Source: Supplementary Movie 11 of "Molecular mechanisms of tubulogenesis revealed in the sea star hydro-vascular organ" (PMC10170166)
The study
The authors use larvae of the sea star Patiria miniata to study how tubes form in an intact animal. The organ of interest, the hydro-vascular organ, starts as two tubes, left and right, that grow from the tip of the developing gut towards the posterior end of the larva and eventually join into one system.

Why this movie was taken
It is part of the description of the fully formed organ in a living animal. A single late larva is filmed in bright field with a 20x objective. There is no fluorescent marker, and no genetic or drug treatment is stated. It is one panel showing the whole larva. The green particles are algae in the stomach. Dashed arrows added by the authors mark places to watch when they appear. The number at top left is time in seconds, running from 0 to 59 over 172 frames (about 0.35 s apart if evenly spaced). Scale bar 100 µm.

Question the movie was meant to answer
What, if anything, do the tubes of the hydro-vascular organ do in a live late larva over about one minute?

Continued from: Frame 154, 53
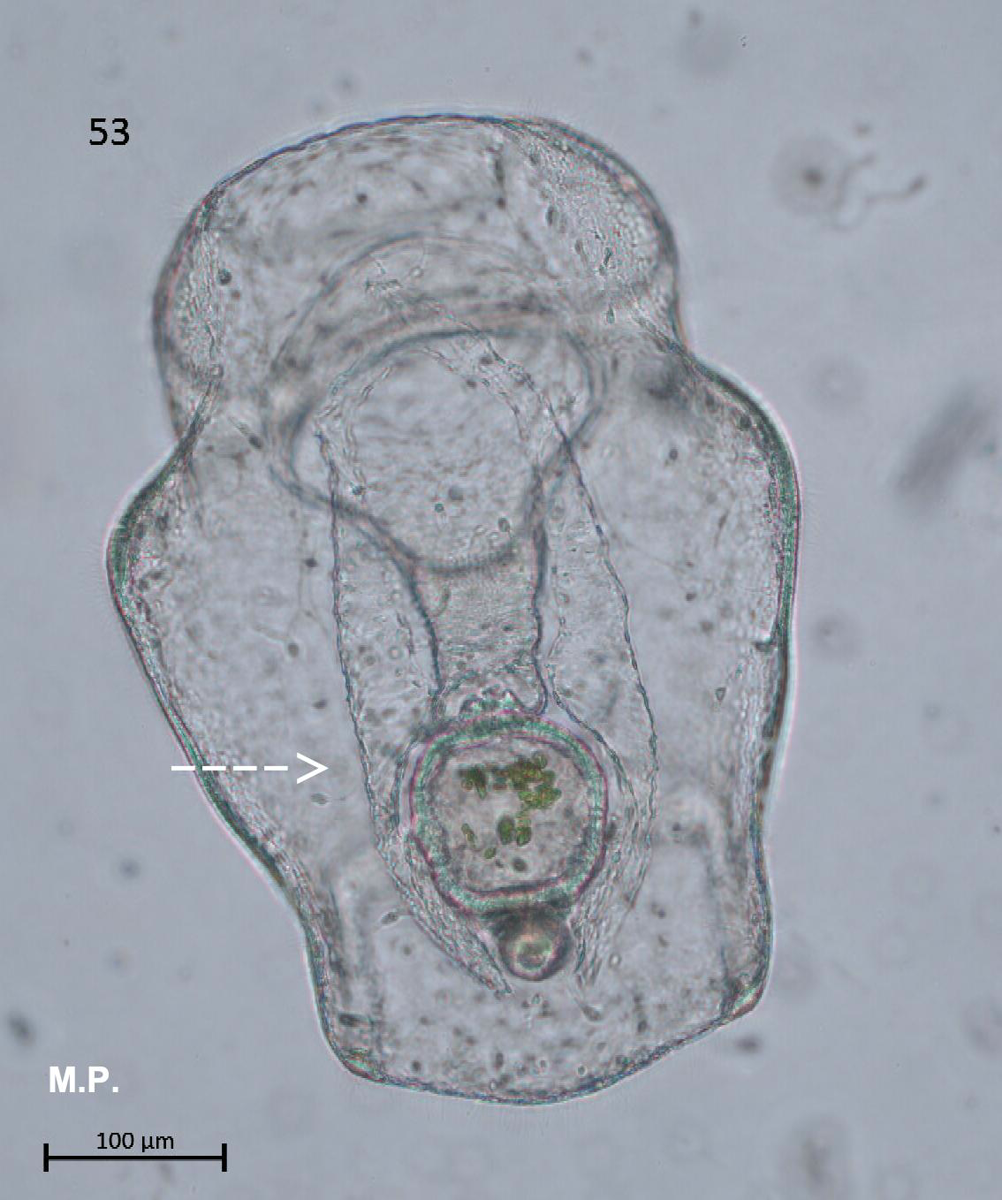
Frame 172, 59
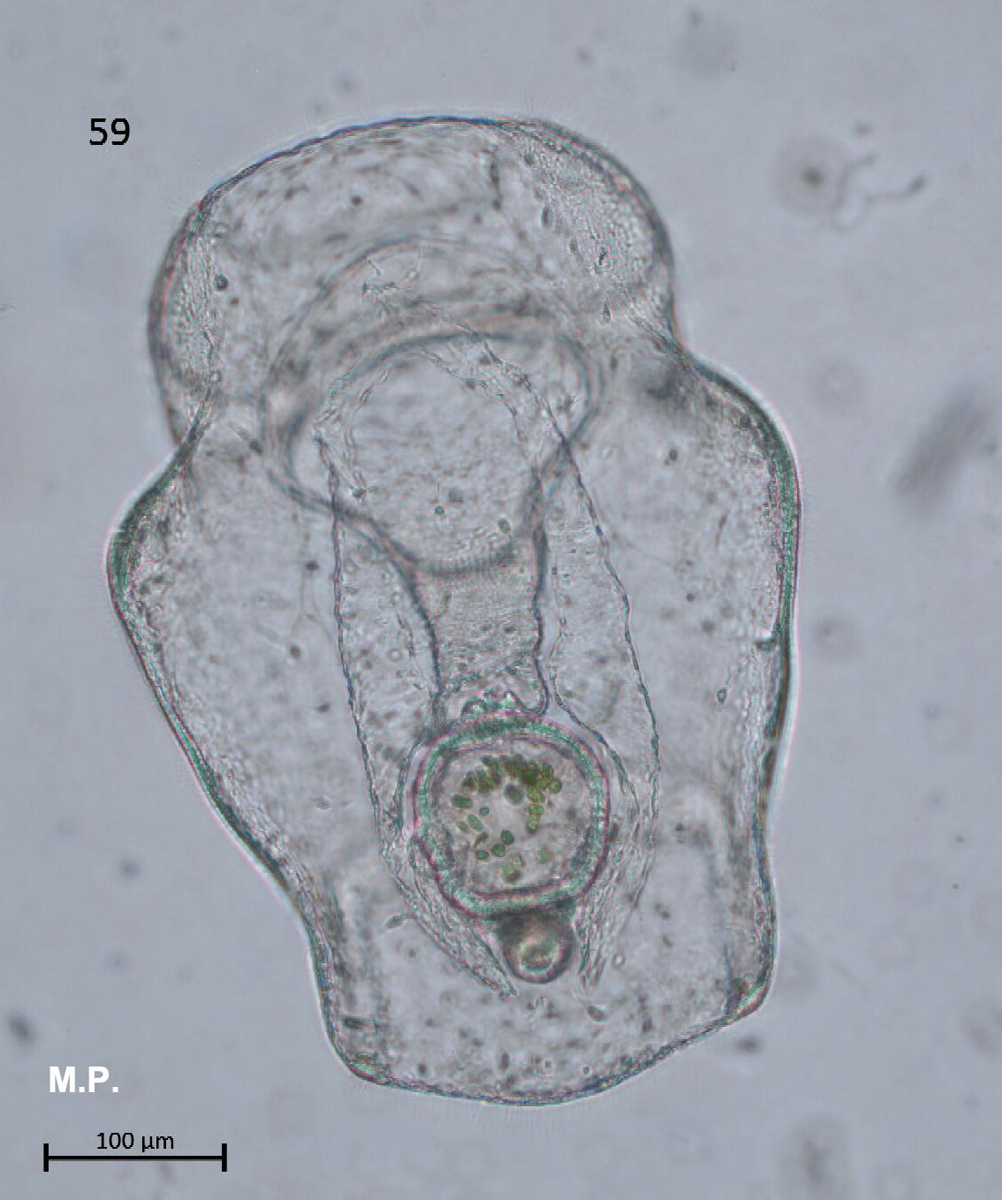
The larva ends the minute quietly: the marked tube finishes relaxing and no new twitch follows. The last half micrometre of its shortening fades by about 55 seconds, when the arrow disappears, and its length then holds. The wall also drifts 1-2 µm sideways together with the stomach and the opposite tube, so that part is slight movement of the whole larva. Mouth, arch and oesophagus hold still too. No swallow has followed for about 22 seconds, confirming that swallowing is not strictly periodic here.

Inside the round stomach, the central algal clump breaks into single cells that spread along one side and towards the intestine, leaving a clearer centre, while the oesophageal band persists. Since a cleared centre forms here without a squeeze, circulating ciliary flow is probably enough to produce it.

Over the minute the marked tube has shortened lengthwise several times at uneven intervals, each time quickly and with slow recovery, and never with a travelling constriction. That pattern fits lengthwise rather than circular muscle in the tube wall, although the muscle itself is not visible in bright field.

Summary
The larva carries a muscular gut between two thin-walled coelomic tubes that join in front of the mouth. Three kinds of movement occur. First, the tube marked by the first arrow twitches along its length: its wall beside the oesophagus slides rearward and its wall beside the stomach slides headward, shortening the tube by up to about 6 µm (roughly 5%) in one to two seconds, with recovery over several seconds. This begins at about 3.5, 7, 12.5, 21 (very small), 26, 30.5 and 48.5 s.

Second, the whole anterior end pulls back at about 4 s and again at 8.6 s, straightening the arch of the tubes and moving the body front about 14 µm in all, then releases from 11.5 s and has rounded again by about 18 s.

Third, ring muscle squeezes the oesophagus at 21-23 s and 37-39 s. Each time the mouth end releases first, the stomach entrance bulges in and puckers, and the whole body lengthens and narrows by roughly 10 µm. Between swallows, algae keep circulating in a round stomach, probably driven by cilia.

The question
Yes, the tubes contract, repeatedly and irregularly, by shortening rather than squeezing. The clearest case is at 48, when the gut is still: the marked tube's two stretches of wall converge by 5-6 µm while the opposite tube stays within half a micrometre and the stomach within one. The twitches at 3, 26 and 30 look the same. The opposite tube shows less: its wall creeps 2-3 µm toward the mouth corner between 23 and 26, near the second arrow, probably a weaker local shortening. No lumen pinches and no wave travels, so looking for a constriction would miss all of this. The authors' description of the movie attributes the twitches to longitudinal muscle in the tubes; the shortening seen here fits that, but bright field shows the movement and not the muscle. The large pull at 4 to 12 may include anterior tube muscle, but mouth and body front move with it, and dorsal muscle known to bend sea star larvae (PMC6417731) is an alternative.

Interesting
1. One tube twitches while its neighbour is still. The two sides may be driven separately, perhaps by different nerve or stretch inputs. I am confident of the asymmetry in this larva and unsure whether it is general. Calcium imaging of both tubes, with actin staining to compare their muscle, would test it.

2. Twitches may stir the fluid inside the tubes, adding to the cilia that beat there. The wall bows outward by about 2 µm as the tube shortens, as expected if a fixed volume of fluid is held. I am fairly sure of the bowing; fluid movement is a guess. Beads injected into a tube, with swallowing blocked, would show it.

3. Some twitches come just before larger movements: by about a second before the pull at 4, and by about a third of a second before the swallow at 21. Others, at 26, 30 and 48, lead to neither, so this may be chance. Longer recordings of several larvae, testing whether twitch and swallow times are linked, would decide.

